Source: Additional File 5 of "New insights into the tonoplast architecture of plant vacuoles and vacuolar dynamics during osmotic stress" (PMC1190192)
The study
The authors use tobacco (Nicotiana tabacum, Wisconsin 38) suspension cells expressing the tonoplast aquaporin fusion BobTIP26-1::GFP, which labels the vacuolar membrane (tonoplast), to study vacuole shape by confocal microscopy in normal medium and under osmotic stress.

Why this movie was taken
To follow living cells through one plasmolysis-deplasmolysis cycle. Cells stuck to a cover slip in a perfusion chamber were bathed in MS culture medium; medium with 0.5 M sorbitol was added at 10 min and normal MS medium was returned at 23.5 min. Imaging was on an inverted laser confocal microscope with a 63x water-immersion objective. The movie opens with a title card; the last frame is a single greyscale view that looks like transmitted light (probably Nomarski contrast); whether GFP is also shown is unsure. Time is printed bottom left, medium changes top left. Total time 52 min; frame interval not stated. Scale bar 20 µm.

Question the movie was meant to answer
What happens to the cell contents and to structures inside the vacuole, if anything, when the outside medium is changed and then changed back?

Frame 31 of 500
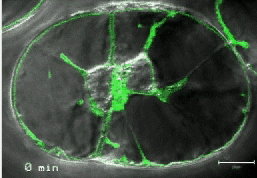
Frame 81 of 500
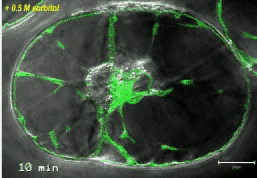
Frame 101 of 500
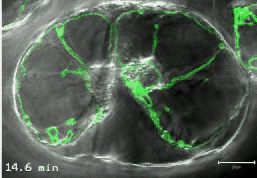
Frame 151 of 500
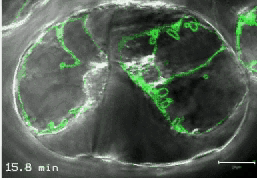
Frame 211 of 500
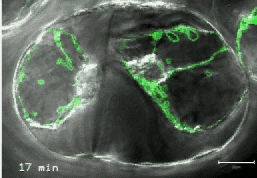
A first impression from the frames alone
The tonoplast store visible in the turgid cell is used up before the vacuole regains full size, and label is then lost. Seen: at 0-13 min the fully turgid cell carries a dense TIP-GFP patch beside the cross wall and several strands. The patch moves with this cell when the sisters separate, and the first loops form next to it. During re-swelling it thins to a sheath and is essentially gone by 44-46.5 min, with the strands reduced to stubs, although the section is only a little over 80% of turgid. Label disappears by 49 min. So less folded tonoplast is visible near the end than at the start, at a smaller size. Inference: the cycle may have a net cost in tonoplast (membrane internalised, pinched off or degraded), so the reserve runs out early and the vacuole fails. This sharpens the existing 'too little membrane' guess into a testable sequence: reserve gone, then rupture. Paling GFP contrast after 41 min and the single plane weaken it.

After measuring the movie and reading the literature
Vacuole membrane patch thins, then label vanishes
As shrunken tobacco cells swell again, the thick folds of vacuole membrane visible in one slice thin out in all three cells that can be measured and then the label vanishes from each cell at a different time, but some labelled structure is still visible just before loss in every cell, so a membrane shortage as the cause is untested.

The claim needs total tonoplast area, vacuole volume and an illuminated control without plasmolysis. None exists in the paper's movies, so the proposed cause, a membrane reserve that runs out, cannot be tested here.

The sequence in the scale-bar cell is real. A dense patch is present before sorbitol, goes with this cell when the sisters part, and loops form beside it. On re-swelling the widest labelled structure falls from 10.1 um at 31.7 min to 3.3 um at 46.5 min, at 82% of the turgid section, and label is absent at 49 min. The overlay has a brightness ceiling, but repainting an early image with brighter grey does not reproduce this thinning.

The other two measurable cells give mixed evidence. Thick label falls before loss in 3 of 3 cells, to 28%, 32% and 42% of its value at 31.7 min, as the reader's order predicts. Yet some labelled membrane remains in 3 of 3 in the last labelled image, and in 1 of 3, the left sister, a layer 4.0 um wide remains at about 94% of the turgid section, against about 1.1 um for bare cortex. That layer may be cytoplasm lined by tonoplast. The right cell and the neighbour were close to single-sheet width. Thinning is also expected of any healthy re-swelling, and no surviving cell is available for comparison.

Green area in one slice is a poor gauge of total membrane. Half of it is lost in the right cell during contraction. The long strand is visible in transmitted light with almost no green before treatment, later turns green, and then loses green while still visible. So strands 'reduced to stubs' need not have been consumed. The nucleus also leaves and re-enters view, and a z-series of another plasmolysed cell shows folds changing strongly with depth.

The firmest result is that label disappears stepwise in 3 of 3 cells at three different times: by 41, 49 and 52 min. This excludes bleaching or detector drift as the cause. With the coarse, bright appearance afterwards it most likely marks vacuole rupture and death, which is inferred.

The paper uses this movie to show cells regaining shape and folds unwinding and does not mention the loss of label. Swelling followed by tonoplast rupture is known in plant cell death. What is left is modest: three cells in one movie, shown as recovering, appear to fail, for a reason that remains open.

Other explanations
1. Net tonoplast cost, reserve exhausted, then rupture (the reader's): about 20%. For: order in the right cell, thinning in 3 of 3. Against: residue in 3 of 3, clearly thick in 1; half the right cell's green goes during contraction; strand visible without green. Total area never measured.
2. Injury by light, sorbitol or fast dilution, independent of membrane: the largest share of the 65%. For: all cells in view fail late. Against: no direct evidence; no control.
3. Focal-plane change: about 5% for final loss, likely for part of the strand and patch changes. For: the nucleus is hidden at 23.5-30.5 min and visible again at 33 min; strand control.
4. Bleaching or detector drift: under 5% for final loss, since one cell is at zero while its neighbour keeps label in the same image. It may add to gradual paling.
5. Display ceiling: does not explain thinning in the right cell, explains part in the left.
6. The patch as cytoplasm-rich, multi-sheet tonoplast by the nucleus, moved by streaming: its width varies 7.8-12.7 um before any effect of sorbitol.

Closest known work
Nearest: PMC1190192 (source, opened): same movie, unwinding of folds reported; left as new is only that label is then lost cell by cell and that folds thin first, with no cause shown.
PMC3466136 (opened in passages): vacuole swelling followed by tonoplast rupture in lace plant cell death; same kind of end event, but developmental and with no osmotic cycle.
PMC4411111 (opened in passages): vacuolar bulbs proposed as membrane reservoir or site of breakdown; a mutant with more bulbs showed no obvious growth difference.
PMC4844282, PMC5853952 (opened in passages): plasmolysis cycles with cytoskeleton and ER markers; no tonoplast budget.
PMC5024706, PMC10175559 (opened in passages): vacuole volume, no reserve exhaustion in the passages seen.
From memory, a lead only: protoplasts lysing on re-expansion after losing plasma membrane to vesicles; my searches did not find it.

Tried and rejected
My first version said the neighbour lost label from a 4 um band: withdrawn, since that value touches the image edge; inside the frame it is 2.2-2.5 um. It also blamed the display ceiling for the right cell's thinning: rejected by simulation. A fixed green threshold as a measure of store: rejected. Bleaching or uniform defocus as cause of final loss: rejected by different times in one field. Section areas are hand-traced, with no repeat tracing to give an error.

